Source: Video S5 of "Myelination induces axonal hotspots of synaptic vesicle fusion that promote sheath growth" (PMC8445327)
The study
The authors image synaptic vesicle fusion in single neurons in the spinal cord of living, paralysed zebrafish larvae and ask how it relates to the wrapping of axons by myelin.

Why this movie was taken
It compares an individual reticulospinal axon in a homozygous wildtype sibling with one in a homozygous myrf UE70 mutant, which has severely reduced myelin in the central nervous system. Neurons express SypHy (synaptophysin with four pH-sensitive pHluorins), which is quenched inside acidic vesicles and brightens on fusion; residual surface signal outlines the cell. Larvae were 4-5 days old, imaged at about 1 Hz. Top panel: raw fluorescence (F); bottom: ΔF/F, both in false colour. The wildtype label is on the first frame and the mutant label on the last, so the two seem to be shown in sequence. The main axon runs along the bottom, with collateral branches, which carry presynaptic terminals, above it. Myelin is not shown. Clock in min:sec; scale bar 5 µm. White arrowheads on an end still mark events annotated by the authors.

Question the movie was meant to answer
Does reduced myelination affect vesicle fusion in these neurons, and if so, in the main axon, the collaterals or both?

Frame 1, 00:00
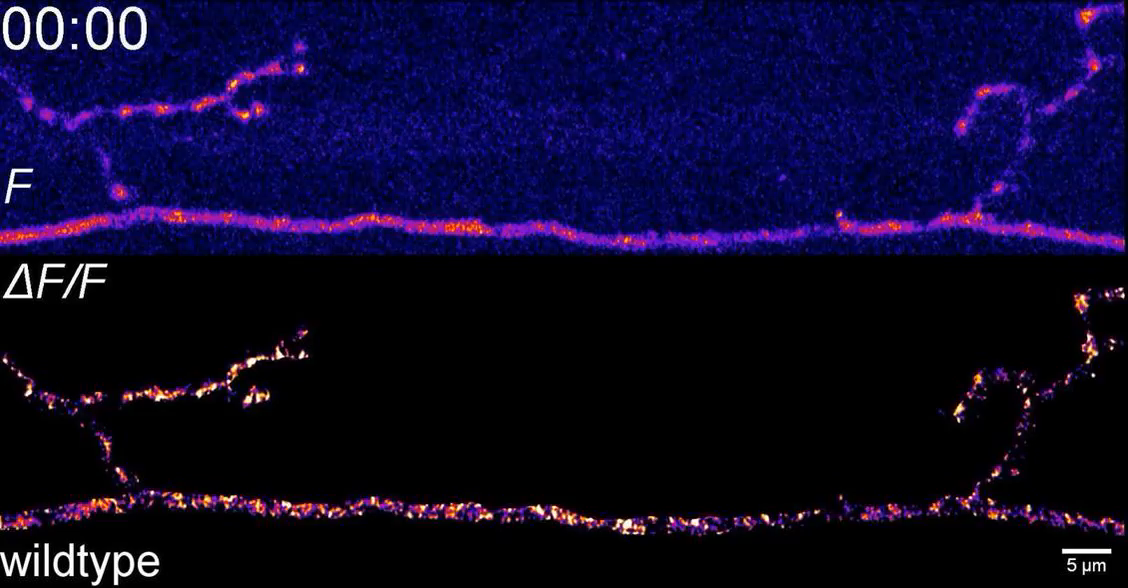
This wildtype reticulospinal neuron sends a long axon from the brainstem down the spinal cord, where such neurons help drive locomotor circuits. Its main axon is the part oligodendrocytes can wrap, while its collaterals carry presynaptic terminals. Action potentials admit calcium, synaptic vesicles fuse, and SypHy leaves their acidic lumen and brightens; it dims again as the protein disperses or is retrieved and reacidified. Fusion can also occur along the axon shaft, where released cargo could signal to myelinating glia. Paralysis stops movement without silencing the spinal circuits.

The myrf comparison asks whether myelin in turn influences fusion. A deficit confined to the main axon would suggest a local effect of wrapping; one shared with collaterals would point to a cell-wide or circuit-wide change.

At this moment the neuron shows no clear fusion event. SypHy fills the main axon continuously but unevenly, whereas two collateral arbors are beaded, their swellings probably vesicle-rich boutons. That steady brightness reflects surface and incompletely quenched SypHy, so bright beads are not necessarily active. The ΔF/F signal is dense speckle raised over axon and collaterals alike. A rise shared by the whole cell is not what fusion at one site would give; it is probably pixel noise on top of a reporter that has not yet bleached. Fusion should instead appear as a coherent rise confined to one spot.

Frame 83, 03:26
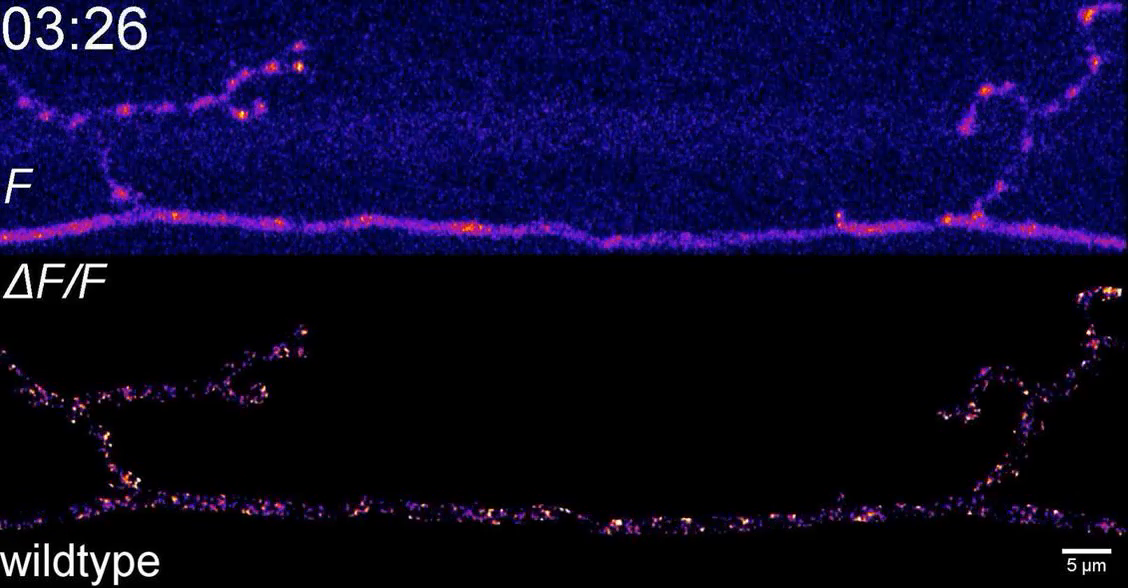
The wildtype neuron appears to fuse vesicles at separate points along its main axon, away from the collateral terminals. The authors mark one shaft site from 00:20 and a second, about 12 µm away, from 00:30, where SypHy forms compact rises. The ΔF/F of the whole shaft is still high then, so the raw fluorescence is the safer evidence. Both arrowheads have gone by about 01:15, yet the first site keeps some of its brightness at 01:40. SypHy exposed by fusion may therefore linger before dispersal or reacidification, although repeated fusion would look similar. A third site, beside a short stub on the axon, is marked from 02:51 to 03:21; SypHy there builds by roughly a quarter over some twenty seconds and has fallen back as the arrowhead goes.

Because the events are local and scattered, individual axonal hotspots probably fuse vesicles independently, rather than the whole shaft releasing at once. No collateral site is marked in this interval, which does not prove they are silent.

SypHy also dims gradually across axon and collaterals, most likely through photobleaching rather than falling vesicle fusion.

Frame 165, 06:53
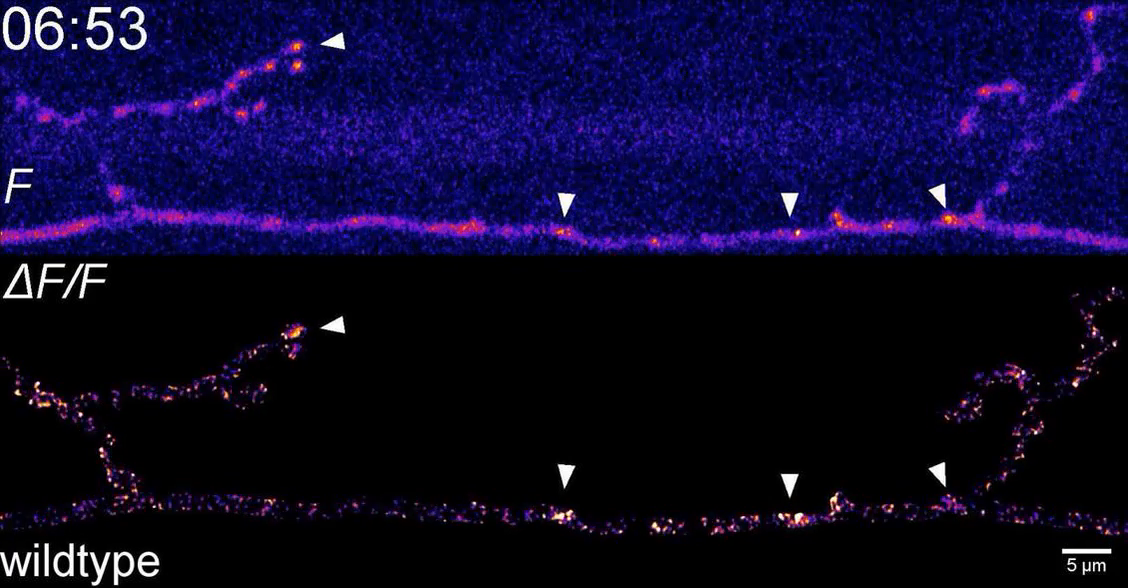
The wildtype neuron moves from a quiet stretch, with no marked event from 03:26 until about 04:50, to fusing vesicles at several places, now including a collateral. From 04:52 the authors mark a shaft site near a collateral's base, where SypHy is clearly brighter by 06:53 although its ΔF/F rise is modest. A second shaft site is marked from 06:18, its SypHy roughly doubling at its peak. At 06:48 a third shaft site and a tip of the other arbor are marked together, some 30 µm apart or more; the tip is probably a presynaptic bouton. The stub noted earlier brightens again from about 05:45 without an arrowhead, so it may be a recurrent hotspot.

An action potential or burst travelling through the whole cell could trigger the paired onset in both compartments, with local release probability deciding which sites respond. Independent spontaneous fusion remains possible, because membrane voltage is not recorded and the other two sites had begun earlier. Brightness persisting at a marked site could mean slow SypHy retrieval or repeated fusion.

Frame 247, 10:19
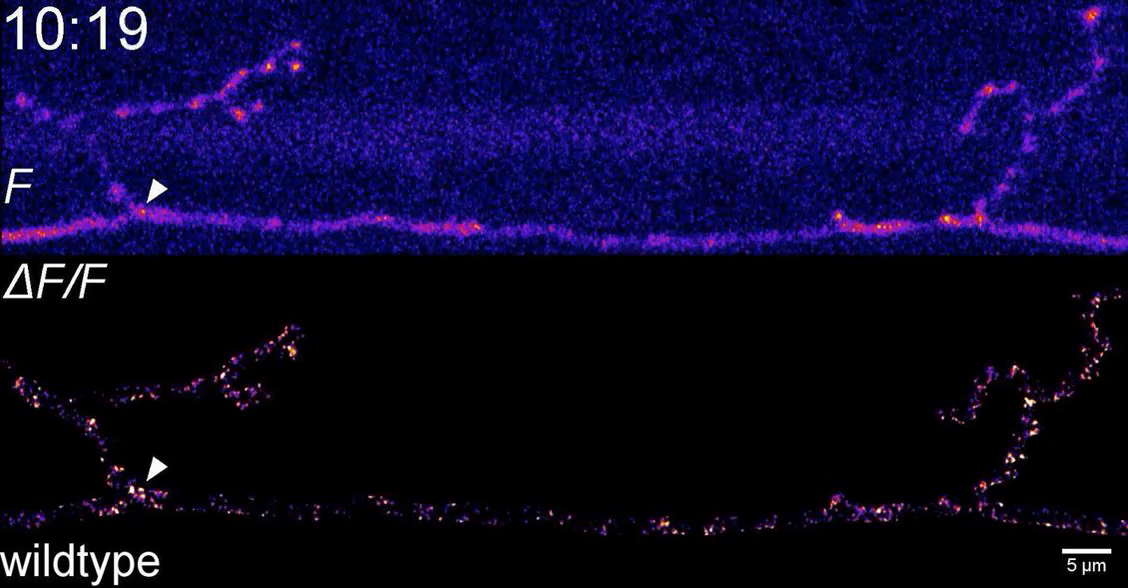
The wildtype neuron keeps fusing vesicles in both compartments, with its sites starting and ending in a staggered way. The 06:53 cluster breaks up over about ninety seconds: one shaft site loses its mark by 07:08, the collateral tip and another shaft site by about 07:25, and the site at a collateral's base only after 08:24, with its SypHy still bright afterwards. Meanwhile a side twig of the other arbor is marked from 07:03 to about 08:59, with only a weak rise, and a further shaft site is marked from 07:13 to 07:48. That shaft site lies only 2 to 3 µm from the one that has just ended, so it could be a neighbouring hotspot or exposed SypHy spreading along the axon.

The clearest collateral event starts at 09:14, where SypHy partway along a branch brightens sharply, stays marked until 09:59 and has largely faded by 10:19. Two more shaft sites are marked from 09:29 and 09:39; the first, where a collateral leaves the axon, is still marked at 10:19.

This staggering weakens my suggestion of a shared trigger at 06:53. Sites probably differ in release probability, and in how fast they clear SypHy or how often they fuse again.

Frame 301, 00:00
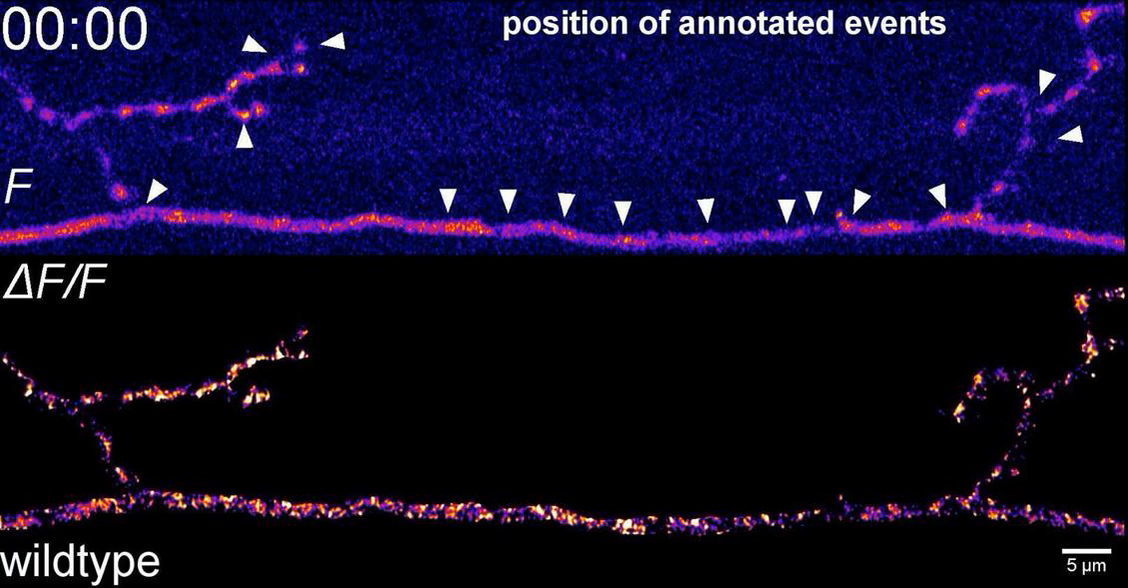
The wildtype neuron ends its recording with vesicle fusion shifting among sites in both compartments. At 10:45 the collateral-base site is still marked, joined by a site near a collateral tip and one at a branch point in the other arbor. Both collateral sites remain marked at 11:25, with local though speckled ΔF/F rises. None is marked at 11:50, and by 12:15 an isolated shaft site brightens compactly in both F and ΔF/F. Such a single-site rise supports local control of release over a wave along the axon.

The final still gathers the recording's annotated positions over its 00:00 image: about ten on the main axon and five on collaterals. Its brighter SypHy and ΔF/F throughout are therefore the less-bleached starting state, not a burst of fusion. The shaft positions all lie between the two collateral bases, several far from either branch, so axonal fusion is not confined to branch points. Positions do not show how often each site fused, but they give a wildtype reference for the mutant.

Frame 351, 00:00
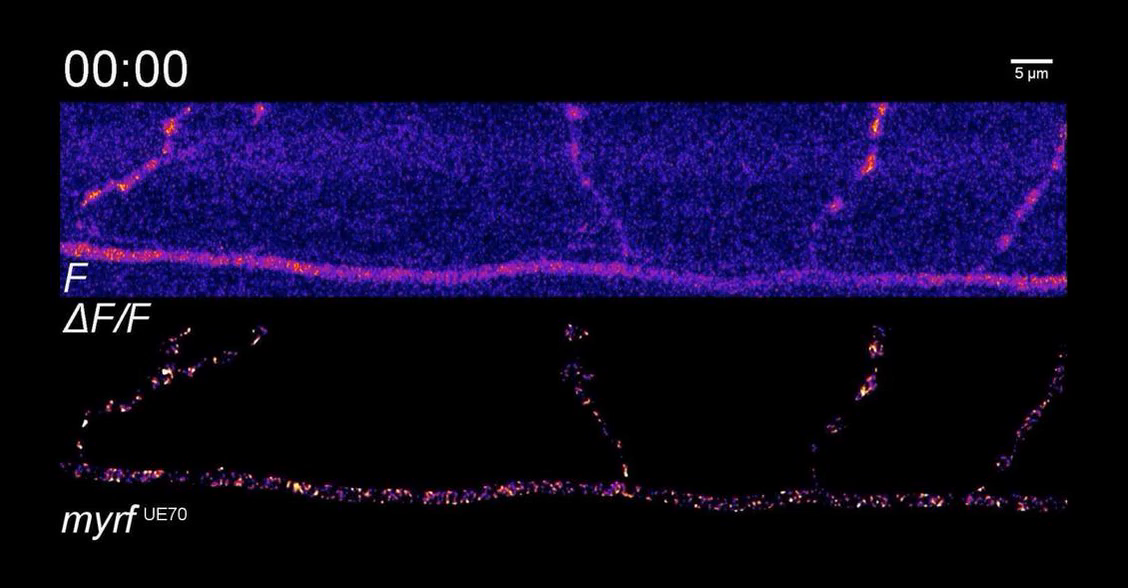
The movie now moves to another animal, so the differences here are between two neurons rather than a change over time. This *myrf* mutant reticulospinal neuron still has a continuous main axon and beaded collaterals, and SypHy reaches both. Severely reduced myelin therefore has not prevented this cell from building branches or, probably, from delivering vesicle proteins along them. In other work, Myrf acts within oligodendrocytes to drive myelin gene expression, and larvae with this allele keep about a third of the usual number of myelinated spinal axons (PMC8570833), so any change in neuronal fusion is most likely an indirect effect of the altered glia.

No fusion event is evident yet: ΔF/F is scattered speckle without a coherent local rise, and weaker overall than in the wildtype at its start. About four collaterals leave some 120 µm of axon, against two on about 115 µm in the wildtype field, but they are cut off by the crop, so the visible collateral length is similar in the two, roughly 100 and 90 µm. Shafts and visible collaterals can therefore both be compared fairly directly. Baseline SypHy brightness says little about fusion rate, because expression and display scaling may differ.

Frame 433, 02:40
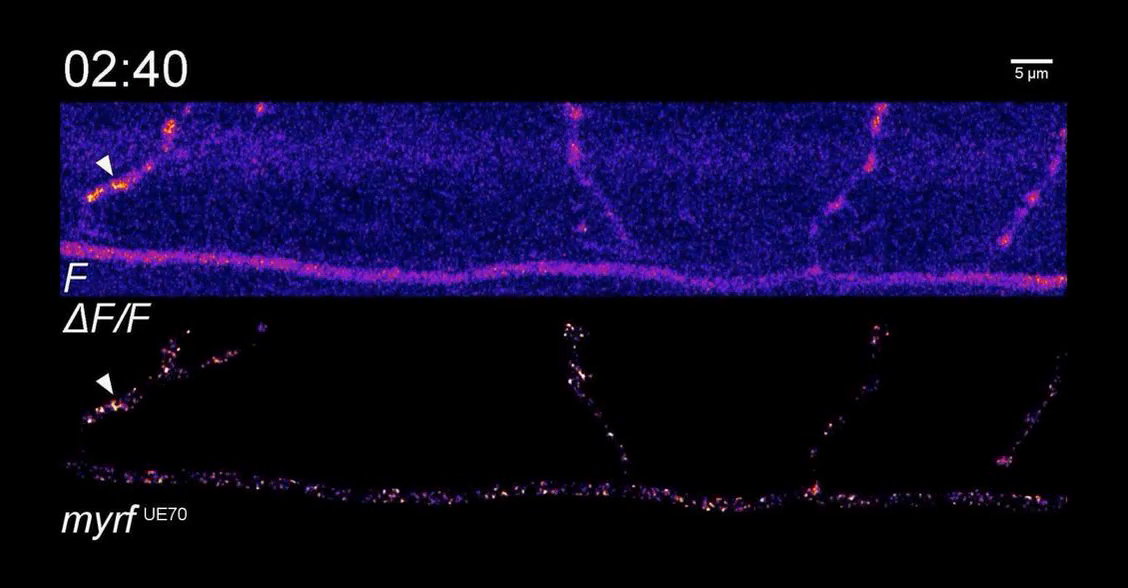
The *myrf* mutant neuron is fusing vesicles, and so far every marked event is on a collateral. A site on the outermost collateral at one end is marked from 00:19 to about 02:09, with ΔF/F raised throughout and falling sharply when the mark goes; a neighbouring collateral is marked from 00:39 to 01:22. The collateral at the opposite end is marked from 01:30 to 02:09, then at a nearby position from 02:25, where SypHy is brighter in both F and ΔF/F at 02:40. The release machinery therefore works in these branches despite severely reduced myelin, and the staggered, overlapping timing again suggests local control.

The main axon has no arrowhead and mostly shows scattered speckle. A small rise at one collateral's base at 02:40 is unmarked and ambiguous. The wildtype neuron had two marked shaft sites by 00:35, so this hints at a deficit confined to the axon, but that neuron also had quiet stretches, and these are single cells.

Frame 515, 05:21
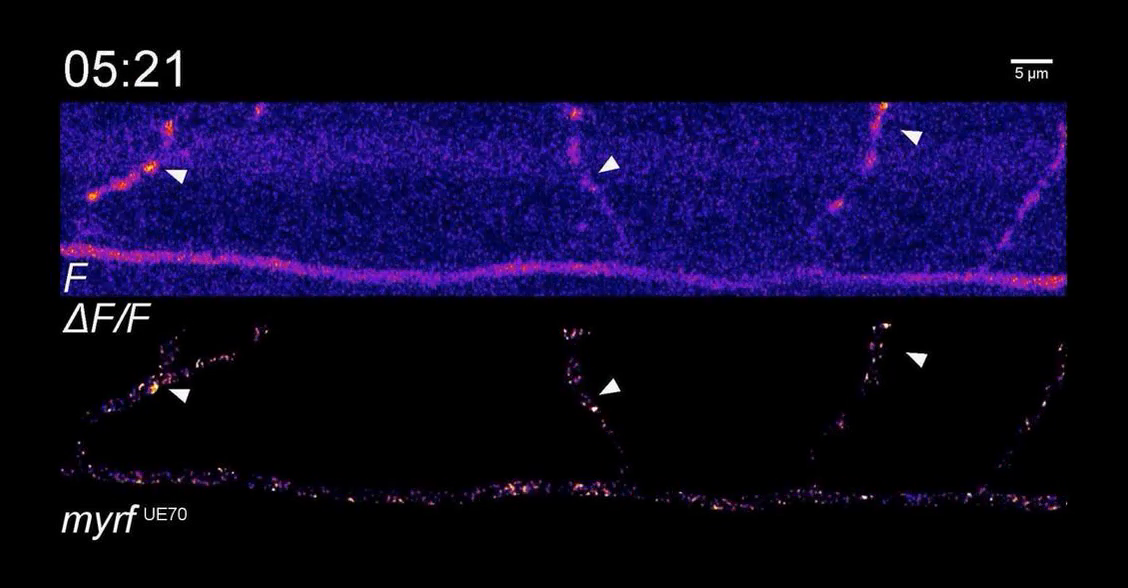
The *myrf* mutant neuron pauses, then resumes vesicle fusion in its collaterals, while its main axon still has no marked event. The 02:40 site is unmarked by 03:08. A middle collateral is then marked from 03:59 through 05:21, its weak ΔF/F rise becoming more compact by 04:54. At 04:54 a fork in the end collateral brightens in both F and ΔF/F and stays bright at 05:21, when a third collateral is also marked, with a less distinct rise.

These active branches act as an internal control: SypHy and the release machinery work in this cell, and a general loss of excitability would probably silence them too. Reduced myelin may therefore remove a local influence that promotes fusion along the shaft, though the mechanism is not visible here. The shaft may not be wholly silent: it brightens briefly near the end collateral's base at 03:59, without an arrowhead. The ambiguous 02:40 rise at another base was gone by 03:08.

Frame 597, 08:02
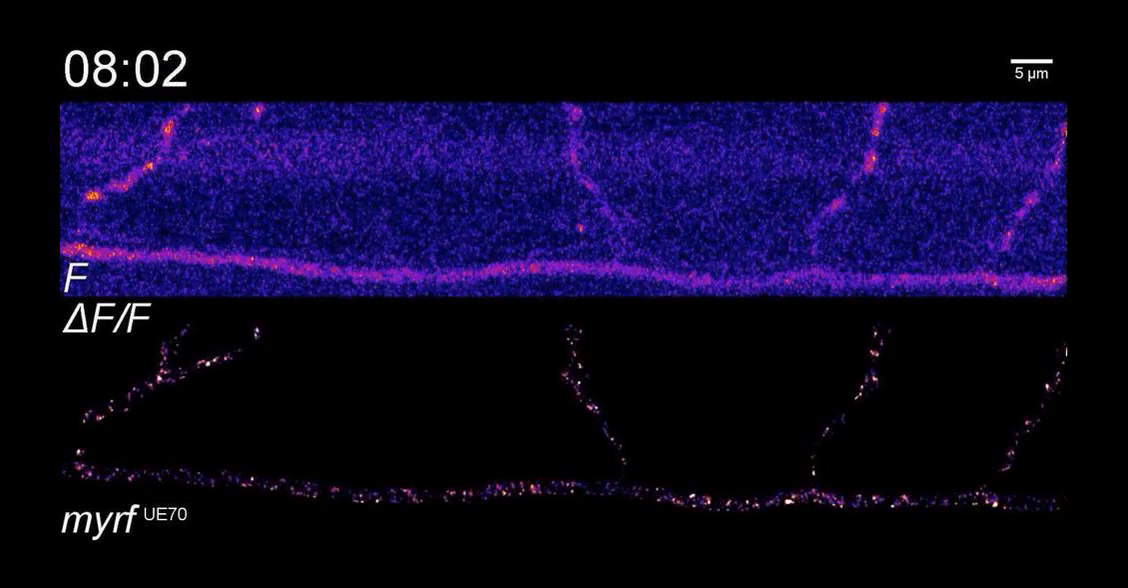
The *myrf* mutant neuron fuses vesicles at two more collateral sites, then enters a stretch without marked events. From 05:37 to 06:20 the authors mark the lower part of the end collateral farthest from the fork, where SypHy brightens. From 06:04 to 06:31 they also mark the narrow neck of the forked collateral, only a few micrometres above the shaft, where SypHy rises by about a third although the ΔF/F signal is small. Vesicles can therefore fuse in a branch close to the axon, so any shaft deficit does not simply reflect distance from terminals.

The fork stays bright in SypHy long after its arrowhead is gone, until about 07:30, and then drops within some twenty seconds; its ΔF/F rise fades over the same period. Slow clearance or further fusion could explain this.

No site is marked from 06:43 to 08:02. The shaft is not featureless, however: at 07:50 to 07:58 a stretch far from any branch brightens together in F and ΔF/F without an arrowhead, and a collateral brightens at the crop edge at 07:34. The shaft rise may be a brief fusion event that the authors' criteria excluded, or noise. This pause therefore adds little evidence for an axon-specific loss.

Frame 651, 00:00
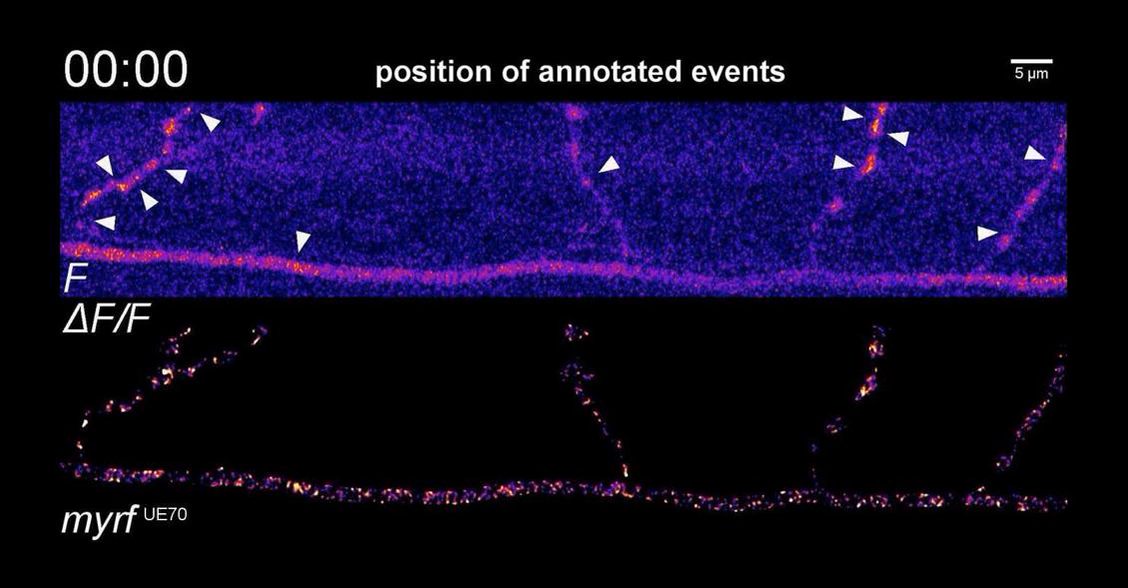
The *myrf* mutant neuron has its first marked fusion event on the main axon: from 08:14 to 08:37 the authors mark a shaft site, where SypHy rises compactly in both F and ΔF/F and then largely fades. The site lies about 26 µm from the nearest visible collateral base, so the mutant shaft can still release vesicles away from branches. Fusion there is therefore reduced rather than abolished. Collaterals stay active: from 08:37 to about 09:20 an upper branch of the forked collateral gives the sharpest event of this recording, its SypHy roughly doubling at once and then vanishing abruptly, and another collateral is marked from about 09:05 almost to the end.

The closing still, again over the 00:00 image, places one marked position on the shaft and eleven across four collaterals, against ten and five, across two, in the wildtype. Recording length does not explain this: the mutant's was about a fifth shorter, yet it has roughly twice as many positions over a similar visible length of collateral. The loss is concentrated in the main axon, so myelinating oligodendrocytes probably promote fusion locally. The count depends on the authors' criteria, since the unmarked shaft rise at 07:50 looked about as large, and single cells cannot establish the effect or its mechanism.

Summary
Reticulospinal neurons fuse synaptic vesicles in collaterals, which carry presynaptic terminals, and along the main axon, where released cargo could signal to myelinating glia. Fusion exposes SypHy to neutral pH, so it brightens locally until it disperses or is reacidified. The wildtype neuron fused vesicles at scattered shaft sites from 00:20, at three shaft sites and a collateral tip at 06:53, and in both compartments until the recording ended at about 12:30. A shaft site and the tip were first marked together at 06:48, but most sites started and ended at different times, which favours local control of release over a wave along the axon. The *myrf* mutant neuron kept a continuous axon and beaded collaterals. Its collaterals fused vesicles from 00:19, with three marked together at 05:21, but its shaft had no marked event until a single one at 08:14. Myrf acts in oligodendrocytes, according to other work, so the sparse axonal fusion is probably an indirect effect of losing myelin or normal oligodendrocytes. SypHy's gradual dimming in the wildtype is most likely photobleaching.

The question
In this pair, reduced myelination goes with much less fusion in the main axon but not in the collaterals. The closing stills show ten marked shaft positions in the wildtype and one in the mutant, over shafts of about 115 and 120 µm; allowing for the shorter mutant recording, that is roughly an eightfold difference. Collaterals have five positions against eleven over similar visible lengths. The 06:53 and 05:21 frames show this contrast; 08:14 shows that axonal fusion is not abolished. The movie answers partly: there is one neuron per genotype, and another wildtype neuron filmed in the study has only four marked shaft positions in a longer recording, so wildtypes vary. Some unmarked mutant shaft rises (07:50) are as large as the marked one, so the count rests on the authors' criteria. A review by one of the authors reports the same result across neurons, reduced axonal but not synaptic fusion in *myrf* mutants, with axonal events commonest in bare stretches beside sheaths (PMC11427734). Myelin is not shown here, so neither cause nor mechanism is established; slower conduction and weaker high-frequency firing, known in these mutants (PMC8570833), might also contribute.

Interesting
1. The wildtype shaft repeatedly brightens at a short stub (marked 02:51 to 03:21, bright but unmarked from about 05:45). It could be a nascent collateral using vesicle membrane to grow, or a release hotspot beside a sheath. The recurrence is fairly clear; its meaning is a guess. Imaging over hours with presynaptic and myelin markers would test this.

2. SypHy stays bright for minutes at some sites: near a collateral base in the wildtype (marked 04:52 to 08:24) and at a collateral fork in the mutant (04:46 to about 07:30), whereas an upper mutant branch brightens and vanishes within 45 seconds (08:37 to about 09:20). Retrieval may be slow at some sites, or fusion repeated. Persistence is clear, its cause is not. Faster imaging with brief external acid quenching could separate surface SypHy from new fusion.

3. The mutant fuses vesicles in a collateral's neck, micrometres above a shaft with few events (06:04 to 06:31). The boundary in release competence may lie near the branch point. The rise itself is fairly clear in raw fluorescence, but confidence in a boundary is low, from one event and with unmarked rises on the shaft nearby. Mapping fusion with active-zone and myelin markers in many neurons would test it.

